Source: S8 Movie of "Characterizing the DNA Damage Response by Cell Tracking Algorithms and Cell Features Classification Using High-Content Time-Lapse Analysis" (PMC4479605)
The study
The authors film living MCF10A cells (non-malignant human mammary epithelium) carrying histone H2B-GFP, which marks nuclei, and 53BP1-mCherry, a DNA repair protein that gathers in spots (foci) at damaged DNA. They X-ray the cells on the microscope at various doses and follow nuclei and foci by automated image analysis.

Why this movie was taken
It follows one nucleus given 4 Gy, to examine where foci lie. It is a single greyscale panel; the caption names no channel, but it is most likely 53BP1-mCherry. Z-stacks (20X objective, 1.25 µm steps) were flattened by maximum projection. The nucleus was centred and elastically registered to remove its own movement. Frames 1-26 are before X-rays, 15 min apart (6.5 h). Frame 27 is 5 min after; frames are 5 min apart to frame 44 (1.5 h), then 15 min apart. The caption ends at 30 h post-irradiation, but these intervals give about 46 h, so late times are uncertain. No clock or scale bar.

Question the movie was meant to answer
Where in the nucleus are 53BP1 foci before and after X-rays, and how do their number, size, brightness and position change, if at all, over time?

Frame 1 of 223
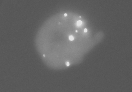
This nucleus of a mammary epithelial cell holds a large pool of 53BP1, most of it spread through the nucleoplasm and giving the diffuse glow, assuming this is the 53BP1-mCherry channel. From other work, a double-strand break makes ATM phosphorylate H2AX in the flanking chromatin; MDC1 then recruits RNF8 and RNF168, which ubiquitinate histones, and 53BP1 binds that mark together with methylated H4. There it limits DNA end resection and favours end joining. A focus is therefore a patch of modified chromatin around a lesion, not the break itself. X-rays will soon add many breaks at once, testing where foci form and how long they last.

No X-rays have been given yet, but the nucleus already carries about eight clear foci: two large, three intermediate and a few small, with four clustered along one side and several near the rim. Large pre-existing foci like these are probably 53BP1 nuclear bodies, which in other cells shield under-replicated DNA inherited through mitosis and mark G1; one frame cannot show the cycle stage. The darker central patch may be a nucleolus, and the faint lobe a nuclear bleb or a neighbour. Because depth is flattened, foci that look interior could lie against the upper or lower envelope.

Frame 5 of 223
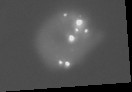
Even without X-rays, this nucleus makes new 53BP1 foci while keeping its large ones and losing a small one. Over the hour, the two largest foci and the one at the rim opposite the cluster hold their places, as expected if each is anchored to one stretch of chromatin and bound 53BP1 is replenished from the nucleoplasm. Beside that rim focus a new one appears, absent at 30 min, faint at 45 and bright by 60, so 53BP1 can assemble within about half an hour. It probably marks a spontaneous break; because no division is under way, it fits poorly with damage carried through mitosis. A small focus within the cluster also brightens, while a transient one beside it shows at 30 and 45 min and is gone at 60. Another small focus, alone on the rim, weakens by 45 min and is not seen at 60, through repair or loss from focus.

The nucleoplasm, rim foci and lobe dim abruptly in the last 15 min with a blurred nuclear edge, more likely a focal shift than 53BP1 loss.

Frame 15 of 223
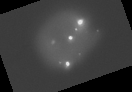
Over these 2.5 hours, still before X-rays, the nucleus clears its smaller 53BP1 foci faster than its large ones. One focus flanking the cluster and one near the nearby rim fade over one to two hours and are gone, while the smaller of the opposite rim pair, probably the one that formed earlier, shrinks to a faint dot in place. Gradual fading without displacement suggests repair finished and the ubiquitin marks were removed, releasing 53BP1. Bleaching may dim everything but cannot explain such selective loss.

The largest focus and the larger of the rim pair persist, consistent with nuclear bodies held over slow-to-resolve lesions; the central large focus contracts. Assembly continues: a focus appears across the nucleus by frame 10, though its sharpening and blurring probably reflect depth, and small foci emerge near another edge and in the lobe. The lobe keeps its place as the nucleus turns in the dish, favouring a nuclear protrusion over a neighbour.

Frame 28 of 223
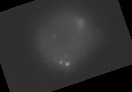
Ten minutes after 4 Gy, the nucleus is probably just starting to mark its new breaks: faint 53BP1 grains dot the nucleoplasm near one edge, around the centre and beside the rim pair. From other work, 4 Gy makes roughly 100 or more double-strand breaks, but foci need the ubiquitin marks to accumulate and usually peak nearer 30 min. A few grains may already be present in the last pre-X-ray frame, so radiation cannot yet be credited with all of them.

Before X-rays, the nucleus dismantled its central large focus in place over about two hours, while the rim pair stayed bright, so even a large focus can be resolved within interphase. A compact focus also assembled across the nucleus, beside the earlier one there, which faded. The smaller rim focus brightened again within 30 min, so my reading that its repair had finished was premature; renewed signalling or a depth change could explain it. The largest focus turned broad and hazy within the first half hour of this interval without losing total signal, which suggests it moved out of focus. It then lost more than half its signal from frame 24 to frame 28. The other foci and the nuclear edge also blur from frame 26, so defocus contributes, though partial dispersal is possible.

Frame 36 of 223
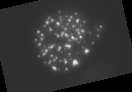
Within 50 min of 4 Gy, the nucleus mounts a full break response: 53BP1 concentrates at roughly 75 foci throughout the main body and the lobe, while most of the nucleoplasmic pool is still there. Dozens of small foci are already distinct at 15 min, so defocus probably hid some at 10 min. The image sharpens markedly between 25 and 30 min, which makes the rise look sudden. From 30 min on, focus number changes little while foci brighten and the nucleoplasm between them begins to darken, losing about a quarter of its signal. This suggests that ubiquitin marks keep spreading along flanking chromatin and recruit more 53BP1.

Some close neighbours now form elongated foci, through possible break clustering or simple overlap in depth. The larger rim focus becomes a lumpy aggregate, perhaps as new breaks beside it join, while its smaller partner shrinks to a small focus. The largest old focus, already hazy, fades among the new ones and has no large counterpart by 30 min, so a big earlier body does not simply persist under new damage, unless depth hides it. A Y-shaped focus elsewhere near the rim, seen by 15 min, condenses into another bright one. Foci border the dark central patch but largely spare it, supporting a nucleolus, where chromatin is sparse.

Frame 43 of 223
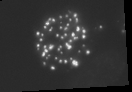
Between 50 and 85 min after 4 Gy, the nucleus moves from marking breaks to consolidating and clearing them: resolvable 53BP1 foci fall from roughly 75 to about 50, mostly through loss of small, faint ones. Those that fade in place have probably completed fast end joining and released 53BP1, which other work places in the first hour or two. The survivors look larger, though overlap in depth and focal changes could also lower the count. The nucleoplasm darkens too, losing about another quarter of its signal, so released 53BP1 does not visibly refill it.

Some neighbours draw together: a loose group near the edge facing the lobe becomes one bright aggregate by about 75 min. Other contacts loosen, as an elongated focus beside the nucleolus resolves into two, and a chain near the opposite rim joins, then separates. This suggests damaged chromatin jostles locally, making and breaking contacts, rather than travelling to a repair centre. The large rim aggregate persists, now two-lobed. The lobe loses its foci one by one until one bright focus remains, through repair or change of depth.

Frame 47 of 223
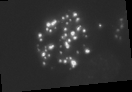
Between 85 min and about 2 h 15 min after 4 Gy, the nucleus keeps closing down repair sites while its surviving 53BP1 foci grow or coalesce. Resolvable foci drop from about 50 to roughly 45, a slower net loss than before, as expected once the most easily joined breaks are finished. A focus bordering the nucleolus fades within half an hour, and a bright one at the rim opposite the Y-shaped focus's former site dwindles over about 45 min. Their near neighbours stay bright, so removal is decided site by site rather than imposed by bleaching or a general focal shift.

Three neighbouring foci draw into a bright round focus beside a rod that lasts at least 30 min. Elsewhere an elongated focus rounds up, and the isolated focus at the rim enlarges. Released 53BP1 may be feeding these slower lesions. The lobe keeps its single focus. Several weaker foci beyond it probably belong to a neighbouring nucleus moving into view.

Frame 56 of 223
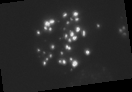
Between about 2 h 15 min and 4 h 30 min after 4 Gy, the nucleus continues its slow phase of repair, going from roughly 45 resolvable 53BP1 foci to about 35, while its diffuse 53BP1 halves again, to about a fifth of the level just before X-rays. Foci falling in number while the diffuse pool also falls argues against simple return of 53BP1 to the nucleoplasm. In other work, unbound 53BP1 is degraded after irradiation, also in MCF10A cells (PMC4206297); bleaching may add to it here.

Small foci still go first, including those around the nucleolus and along the rim opposite the lobe, but large ones can now be dismantled too. A two-part interior focus swells until about 3 h 15 min, then loses one half and leaves a single dimmer focus within an hour. Enlargement therefore does not mark a lesion as unrepairable; the two halves probably held separate breaks that were resolved at different times. Part of the decline is merging: two foci near the nuclear edge become one by about 3 h 45 min, and another pair forms a rod. The central bright pair touches, then separates, supporting local chromatin jostling. The rim aggregate persists and rounds up.

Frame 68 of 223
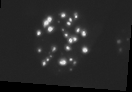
Between about 4 h 30 min and 7 h 30 min after 4 Gy, the nucleus keeps closing repair sites, from roughly 35 resolvable 53BP1 foci to about 26, and now takes apart some of the largest. A large round rim focus, probably the old aggregate, stays bright until about 6 h, turns irregular, then shrinks to a dim dot within roughly 90 min. A late, fast collapse after hours of stability suggests that its lesions were resolved or its ubiquitin marks stripped, so persistence need not mean permanent damage. A central focus fades between 5 and 6 h beside bright neighbours, again site by site. The lobe loses its last focus by about 6 h 30 min, probably through repair, though a depth change is possible.

Other foci fuse or grow: a rim pair joins by about 5 h and enlarges, and a small focus beside the large cluster swells. Released 53BP1 may be feeding these survivors.

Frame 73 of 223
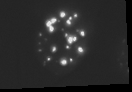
Between about 7 h 30 min and 8 h 45 min after 4 Gy, the nucleus concentrates its 53BP1 into fewer, larger foci. Clear foci fall from about 22 to 17, with several faint traces left. The inner member of a rim pair fades steadily over the hour beside a bright partner, and the chain on the opposite side loses members one by one, so removal remains site-specific. Meanwhile the larger central focus roughly doubles in area without a visible merger, and a rim focus next to the big cluster also doubles, consistent with released 53BP1 reaching lesions whose chromatin is still marked. The isolated bright focus on the lobe side does not grow; it shifts inward and is briefly two-lobed, so growth too is decided site by site.

The big cluster shows local jostling again: its pair closes into a rod by 8 h 15 min and reopens, while the third focus comes to touch it, making a bent trio. Touching in projection need not mean fusion. Two faint foci appear near that flank within 30 min and stay dim, possibly new spontaneous damage or foci changing depth.

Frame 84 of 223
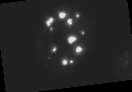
Between about 8 h 45 min and 11 h 30 min after 4 Gy, the nucleus clears most of its remaining small 53BP1 foci and gathers the rest into a few large bodies, taking clear foci from 17 to about 11. Faint foci along one rim and two small ones flanking the central pair vanish within the first hour, including the dim latecomers of the last note, so whatever they marked was short-lived.

Part of the drop is joining. The central pair stays two-lobed until 10 h 30 min, then becomes one body, and another pair compacts by 11 h 30 min. In the trio, two foci form a rod that holds for over an hour, longer than earlier contacts, while the third detaches and then collapses abruptly between 10 h 30 min and 11 h. Contact there did not bind the lesions to a shared fate. In other cells 53BP1 foci fuse like liquid droplets, which may be happening here, though overlap in depth could mimic it. One rim focus dwindles steadily while its neighbour enlarges.

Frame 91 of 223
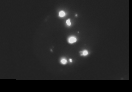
Between about 11 h 30 min and 13 h 15 min after 4 Gy, the nucleus takes apart most of the 53BP1 on one flank while keeping the large bodies elsewhere, leaving six bright foci and a few faint dots. The rod from the old trio thins and dims along its whole length until it is almost gone, with the remnant beside it fading too. These two joined foci, unlike the third, did share a fate, perhaps because their marked chromatin had merged. An oval focus farther along that flank breaks into two dim dots. The rod narrows without blurring, favouring 53BP1 release over defocus.

The central body smooths from a teardrop to an oval and the lower rim body enlarges, consistent with liquid-like rounding and recapture of released protein. Another rim body shifts outward after 12 h 45 min, trailing two short prongs toward the interior. Its chromatin may be stretching as the nuclear edge deforms, or once-overlapping foci may be separating.

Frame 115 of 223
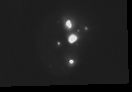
Between about 13 h 15 min and 19 h 15 min after 4 Gy, the nucleus dismantles three of its large 53BP1 bodies one after another, leaving three bright ones. The large lower rim body collapses first, to a trace by 15 h 15 min, while its small partner survives and brightens. The pronged rim body follows within about an hour, and the one at the opposite end starts shrinking only after 15 h 15 min. Each goes from bright to faint within two to three hours, suggesting site-by-site loss of ubiquitin marks, probably as repair finishes. The lower body had been growing, so growth does not predict persistence.

The prongs merge back into their body by 14 h 15 min, against the lasting separation I proposed. As the others collapse, the upper body gains about half its area and the central one only slightly, perhaps capturing released protein, since the nucleoplasm does not visibly brighten. Two small foci appear late, one in the interior and one on the flank, each within about half an hour, possibly new spontaneous damage or a depth change.

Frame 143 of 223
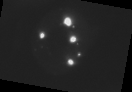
Between about 19 h 15 min and 26 h 15 min after 4 Gy, the nucleus shifts from mainly clearing repair sites to a turnover in which 53BP1 bodies are lost and made at similar rates. The two small late foci prove short-lived, the flank one gone by 20 h 30 min and the interior one almost gone by 21 h 30 min. The central body stays large until about 22 h 45 min, then rounds and shrinks to roughly half its area. Meanwhile the upper body, slightly narrowed before, swells, perhaps recapturing freed 53BP1. The lower body, however, had already enlarged by more than half by 21 h 30 min, before the central one shrank, so renewed local signalling is at least as likely.

New sites also assemble. A focus beside the lower body brightens by 24 h and then dims, and a larger one appears within an hour in the emptied opposite half, still growing at the end. Such late onset suggests spontaneous or secondary breaks rather than direct X-ray hits. The bodies' continuity gives no sign of mitosis, consistent with checkpoint arrest but not proof of it.

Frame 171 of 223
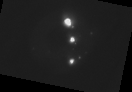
Between about 26 h 15 min and 33 h 15 min after 4 Gy, by the frame intervals, the nucleus resolves its recent 53BP1 sites quickly while two of its three older bodies erode slowly. The focus that had just formed in the emptied half shrinks by 27 h 30 min, is dim an hour later and gone by 29 h 45 min. A lesion made this late can thus still be cleared within hours, so repair remains active and the survivors are probably special sites. The focus beside the lower body also disappears by then; one returns nearby at 32 h and dims, perhaps through renewed signalling or a depth change. Faint foci also appear toward the lobe from about 27 h 45 min, and one persists to the end; the lobe had none after its last focus was lost.

The lower body buds a small side focus that fades by 31 h, and both it and the central body end about a third smaller. The upper body neither swells nor shrinks meanwhile, which weakens my recapture idea, although saturation could hide brightening. Tiny foci stay beside the upper and central bodies without fusing, so closeness alone does not make them coalesce; separate chromatin anchors probably hold them apart.

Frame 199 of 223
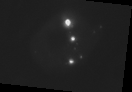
Between about 33 h 15 min and 40 h 15 min after 4 Gy, by the frame intervals, the nucleus opens and closes another repair site while its three old 53BP1 bodies persist. A focus between the upper and central bodies is absent at 34 h 30 min, faint an hour later and brightest near 36 h 45 min, then dims in place to a trace by the end. Assembly within about two hours and slower removal over roughly three suggest a fresh spontaneous or secondary lesion that was repaired, releasing 53BP1. It fuses with neither neighbour, again suggesting separate chromatin anchors.

The upper body narrows and loses perhaps a third of its area, and the central one also ends smaller. The upper body ends smallest even as the transient focus disperses, further weakening the recapture idea and suggesting slow loss of its own chromatin marks. The tiny focus beside the lower body nearly vanishes by 38 h, then returns at the same site, through renewed signalling or a depth change.

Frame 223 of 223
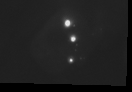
By about 46 h after 4 Gy on the frame intervals, the nucleus still has three old 53BP1 bodies and a few faint foci, including two toward the lobe, but the bodies have diverged. The central one enlarges, mostly after 43 h, to nearly twice its area, while the lower one loses its side bulge and contracts to a compact dot. This corrects my picture of steady erosion: a late body can regain 53BP1, probably because its chromatin marks are renewed or spread again. The upper body rounds and shrinks until nearly 45 h, then re-expands, though a focal change could exaggerate this.

The focus between the upper and central bodies is gone by 41 h 15 min, completing its clearance. The one beside the lower body fades by 44 h, then returns faintly with a companion. A faint focus opens in the opposite half near 43 h 30 min and closes within about an hour, so brief new sites still form. The nucleus has thus dismantled nearly all of its roughly 75 foci in place, with some local merging. The survivors may shield unrepaired or slow-to-repair lesions, but 53BP1 alone cannot show whether their DNA remains broken.

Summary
This nucleus detects broken DNA by gathering 53BP1, assuming that is the channel, onto the marked chromatin around each lesion, and releases it site by site. Before X-rays it carried about eight foci and already made some and dismantled others, so its baseline was not static. Dozens of small foci were distinct by 15 min after 4 Gy, and about 75 were present by 50 min. The nucleoplasm darkened more slowly, losing about a quarter of its signal by 50 min and about four fifths by 4 h 30 min, after the focus count had begun to fall. A pool drawn into foci cannot be the whole explanation; degradation of unbound 53BP1, reported after irradiation in MCF10A and other cells (PMC4206297), fits better, with some bleaching. In the authors' movie of a cell given 0.1 Gy the nucleoplasm kept its signal for 9 h, whereas at 2 Gy it lost about half. Resolvable foci fell to about 50 at 85 min, 35 at 4 h 30 min, 26 at 7 h 30 min and 11 at 11 h 30 min. Small foci mostly went first, while survivors enlarged or merged. Large bodies later collapsed one by one, leaving three bright ones at 19 h 15 min. These lasted to the end, about 46 h on the frame intervals, while fainter foci came and went. Repair probably explains most losses, but the movie shows 53BP1 release, not DNA rejoining.

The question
Partly answered. Before X-rays, a few foci lay near the rim and in the interior (frames 1-26). Afterwards, foci filled the nucleus and lobe but largely spared the probable nucleolus (frame 36). Number rose about ninefold, then fell quickly and later slowly (frames 36-115); refocusing between frames 31 and 32 exaggerates the suddenness of the rise. Foci began small, and survivors became larger and brighter by frames 68-84; late survivors shrank or regrew individually. Most held their places apart from local contacts and mergers, and the last three bodies sat in one half (frames 115-223). As far as they can be followed, the large foci present before X-rays were not these survivors: the largest had no large counterpart by 30 min and the rim aggregate collapsed by 7 h 30 min. Flattened depth hides true distance from the envelope, registration limits motion measurements, saturation limits brightness, and one nucleus shows no general rule.

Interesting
First, new foci assembled around 24 h and 35 h and cleared within hours, while old bodies persisted. Repair was probably still working, so the old bodies may be unusual lesions. I am fairly sure of the timing, less of the cause. Adding labelled PCNA and comparing unirradiated siblings would test whether replication or residual damage makes them.

Second, enlarged bodies sometimes collapsed within two to three hours after long stability (frames 91-115). Size may therefore report the extent of marked chromatin rather than irreparability. The collapse is clear; the cause is a guess. Imaging a ubiquitin-mark sensor with 53BP1, and inhibiting deubiquitinases, would test it.

Third, some touching foci separated or had different fates, while others merged. Chromatin anchoring may limit liquid-like fusion. I am moderately sure, because contacts may be depth overlap. Fast three-dimensional super-resolution with tagged loci, plus photobleaching within foci, would distinguish these.

